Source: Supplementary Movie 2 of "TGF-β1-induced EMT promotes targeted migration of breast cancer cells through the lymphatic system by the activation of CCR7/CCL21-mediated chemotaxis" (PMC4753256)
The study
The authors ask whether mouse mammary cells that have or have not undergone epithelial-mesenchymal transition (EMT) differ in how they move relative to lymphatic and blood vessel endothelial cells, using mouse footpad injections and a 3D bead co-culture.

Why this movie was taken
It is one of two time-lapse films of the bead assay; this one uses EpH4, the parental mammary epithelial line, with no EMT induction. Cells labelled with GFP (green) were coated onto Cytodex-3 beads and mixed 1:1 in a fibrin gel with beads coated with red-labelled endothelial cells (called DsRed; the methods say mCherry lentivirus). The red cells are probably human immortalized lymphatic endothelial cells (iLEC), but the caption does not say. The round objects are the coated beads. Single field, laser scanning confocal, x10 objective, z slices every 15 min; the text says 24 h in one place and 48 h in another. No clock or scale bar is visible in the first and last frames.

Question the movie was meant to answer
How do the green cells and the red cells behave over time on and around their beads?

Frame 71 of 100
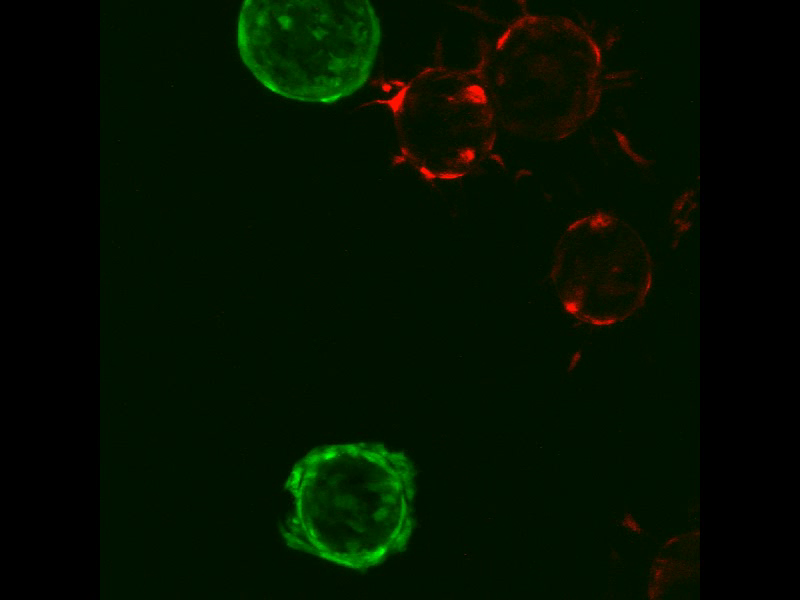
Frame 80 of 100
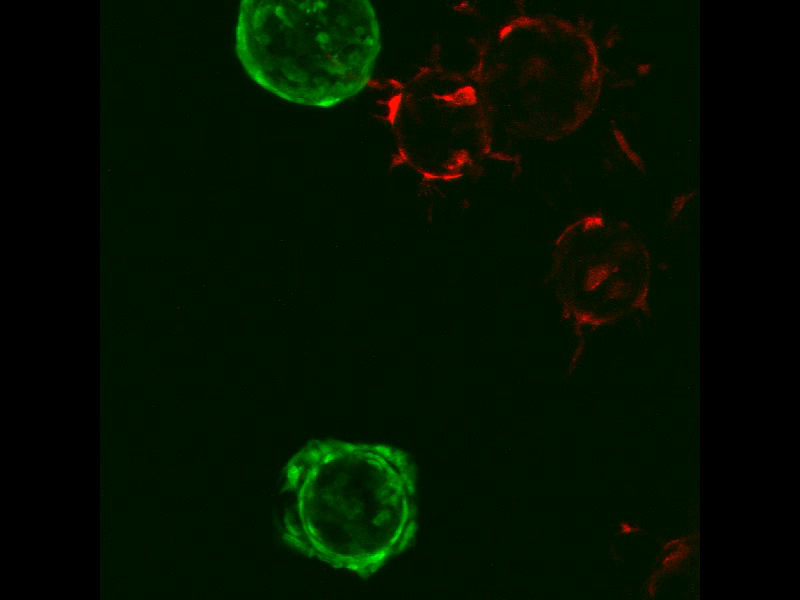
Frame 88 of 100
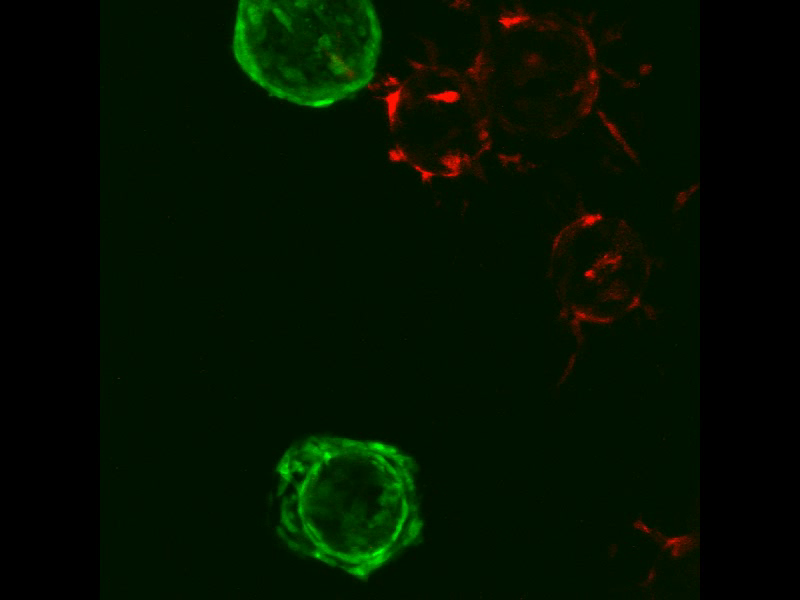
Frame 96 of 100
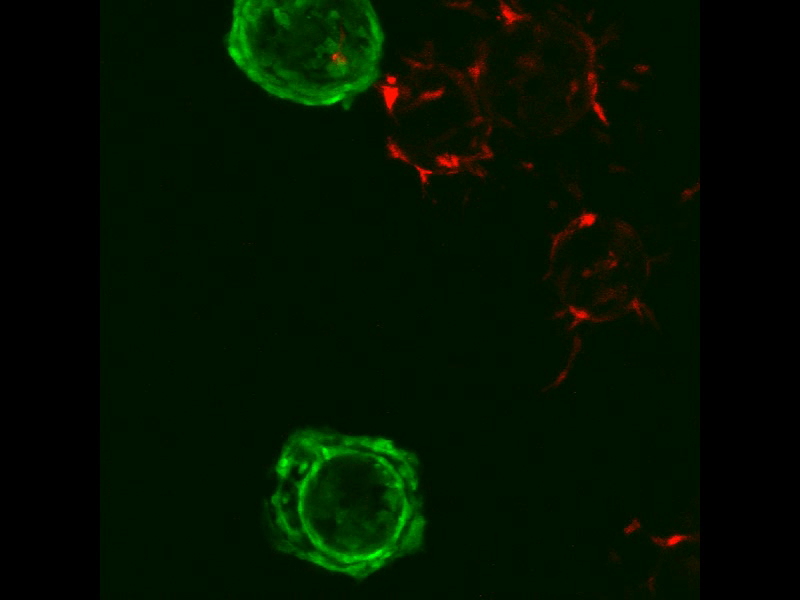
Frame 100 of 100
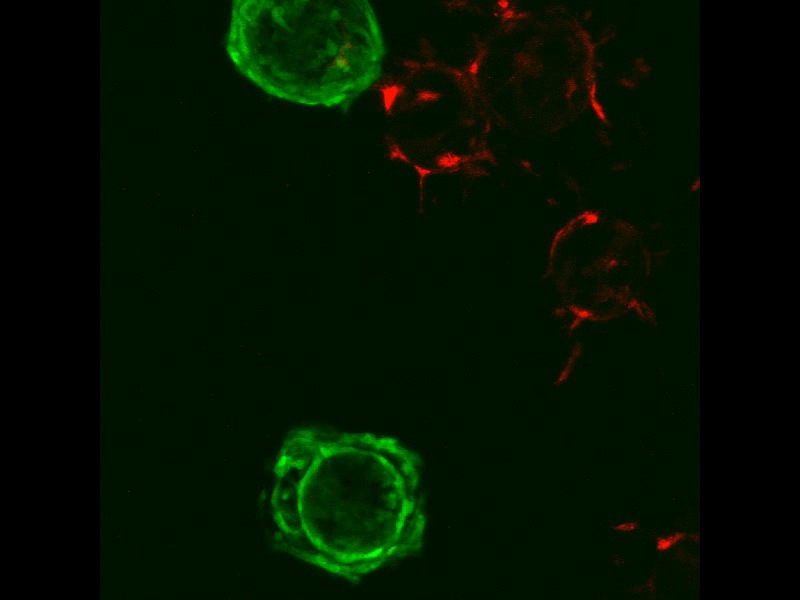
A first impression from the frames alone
The EpH4 coat stratifies outside an intact inner ring and encloses a cell-free gap with small GFP-positive bodies in it. Seen: by the last frames a smooth, circular inner ring lies at about the size of the original frame 1 coat. A second, irregular shell lies outside it, and the gap between them is widest on the side away from the endothelial beads. Small GFP-positive dots or bridges sit in the gap from about frame 91. Because the inner ring keeps the original size, a new layer has probably been added outside the first, rather than the whole coat peeling off. Inference: this could be early lumen formation with cells or debris inside, delamination under crowding, or buckling. Known from other work: mammary epithelium can form hollow, polarised structures in 3D gels. The question the movie was made for (leave or stay) does not cover this behaviour.

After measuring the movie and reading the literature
Breast cell coat thickens and encloses gaps
On one bead in one film, non-invasive mouse mammary cells kept their first layer while new layers grew outside it, and in the flat image one large gap that had been open to the gel became enclosed, while other small gaps opened inside the thickened coat.

The first limits: one EpH4 movie, one clear bead, no z-stack. Closure in 3D, polarity, division and pocket contents could not be tested.

The authors used this film to say that EpH4 cells, which have not undergone EMT, do not migrate. The cells do stay, but the coat of the lower bead changes. The original layer persists as a ring of radius 50-53 px throughout, while the median outer edge moves from 55.5 to 75.5 px. A single radial peak becomes about two around most of the bead, and GFP-positive area triples. Layers are added outside a persisting first layer, as the first reader said.

The wide gap on the left has a history. Two tongues leave the ring between about frames 58 and 72. The bay between them, open to the gel, narrows from 22 degrees to none by frame 87 at one threshold; at a higher one it is still 8 degrees at frame 89 and a thin slit remains to frame 99. Traced backwards, the largest pocket leads to the outside gel. But of six pockets at frame 91 only three do; the other three, including one on the flank facing the endothelial beads, opened within tissue. Bridging is thus a reading for the largest gap, not for all gaps.

Darkness also cuts both ways. The upper pocket stays near gel level. The lower, largest one was gel-dark while open, then rose to a minimum of 19-29, so out-of-plane cells, blur or a dim cell cannot be excluded. One round body, not several, persists there from about frame 90 and moves with the wall. Focus and ring size are steady.

Repetition is poor. The second EpH4 bead, cut by the frame, thickens and shows a double edge without a wide gap. EpXT beads show no such shell by eye, but the automated comparison failed there and on the second bead because the circle fits were bad.

I viewed all seven main figures and Supplementary Figures 1, 3 and 4; none shows EpH4 on beads. Supplementary Figure 2 and the Supplementary Information were not available. The nearest known result is MDCK sheets folding over themselves under collagen to make a lumen. An EpH4 clone makes cysts in fibrin, whereas parental EpH4 made no lumen in Matrigel or collagen.

I commit to outward multilayering of a cohesive coat, with bridging over a bay of gel for the largest gap (0.5). A lumen opening within the coat is the main rival (0.2).

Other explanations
1. True lumen opening inside the coat (0.2; raised from my first draft). For: 3 of 6 pockets trace to tissue; the upper pocket stays near gel level; an EpH4 clone makes cysts in fibrin. Against: the largest pocket traces to the outside; parental EpH4 made no lumen in Matrigel or collagen over 2-3 days; no apical marker here.
2. GFP-poor interior or vacuole of one cell, the dot being nucleus or remnant (0.15). For: large pocket above gel level after closure, border-like septa. Against: the same place was gel-dark until closure.
3. Other cells entering the optical slab from above or below, so closure is only apparent (0.1). For: 2D rendering, faint outer arcs, brightening after closure. Against: fronts move continuously, ring radius and sharpness stable.
4. Whole-coat peeling or buckling (0.05). Against: unbroken inner ring of constant radius.
Dot: dying cell, extruded cell, tongue tip or bridge in section; cannot tell.
Direction away from endothelium: 1 bead, and a small gap also forms on the endothelial-facing upper-right flank; not supported as a cue.

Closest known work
Nearest: PMC4149355 (opened): MDCK sheets under collagen fold from the periphery and a collective front moves over the sheet to make a lumen. Same: gel-covered epithelium, advancing front closing a space above a persisting layer. Different: kidney line, flat sheet, free edge, immediate; not seen against collagen-coated glass.
PMC1802066 (opened): EpH4-J3B1A, an EpH4 clone, forms spherical cysts in fibrin. Same lineage and matrix; different: no bead, days, defined medium.
PMC4231087 (opened): EpH4 spheroids in Matrigel or collagen had no lumen and apical side outward.
Not opened, from search lists: PMC5725907, PMC10849774 (endothelium on beads in fibrin), PMC9311890 (retinal epithelium on microcarriers).
Left as new: only the setting and course, an EpH4 coat on a bead in fibrin that multilayers over a persisting first layer and encloses gaps; no match found in ten title/abstract searches (31 shown; eight used).

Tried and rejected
Whole-coat peeling: rejected. Splices, saturation, gross defocus: not found. Red endothelial body in gap: none. One mechanism for every gap: rejected, origins split 3 of 6 and 3 of 6. 'Pocket as dark as gel' for the large lower pocket: withdrawn, minimum 19-29 after closure. Avoidance of endothelium: not supported. Automated pocket count on the upper bead and EpXT: invalid fits, not counted as absence. Several small bodies: only one isolated dot.

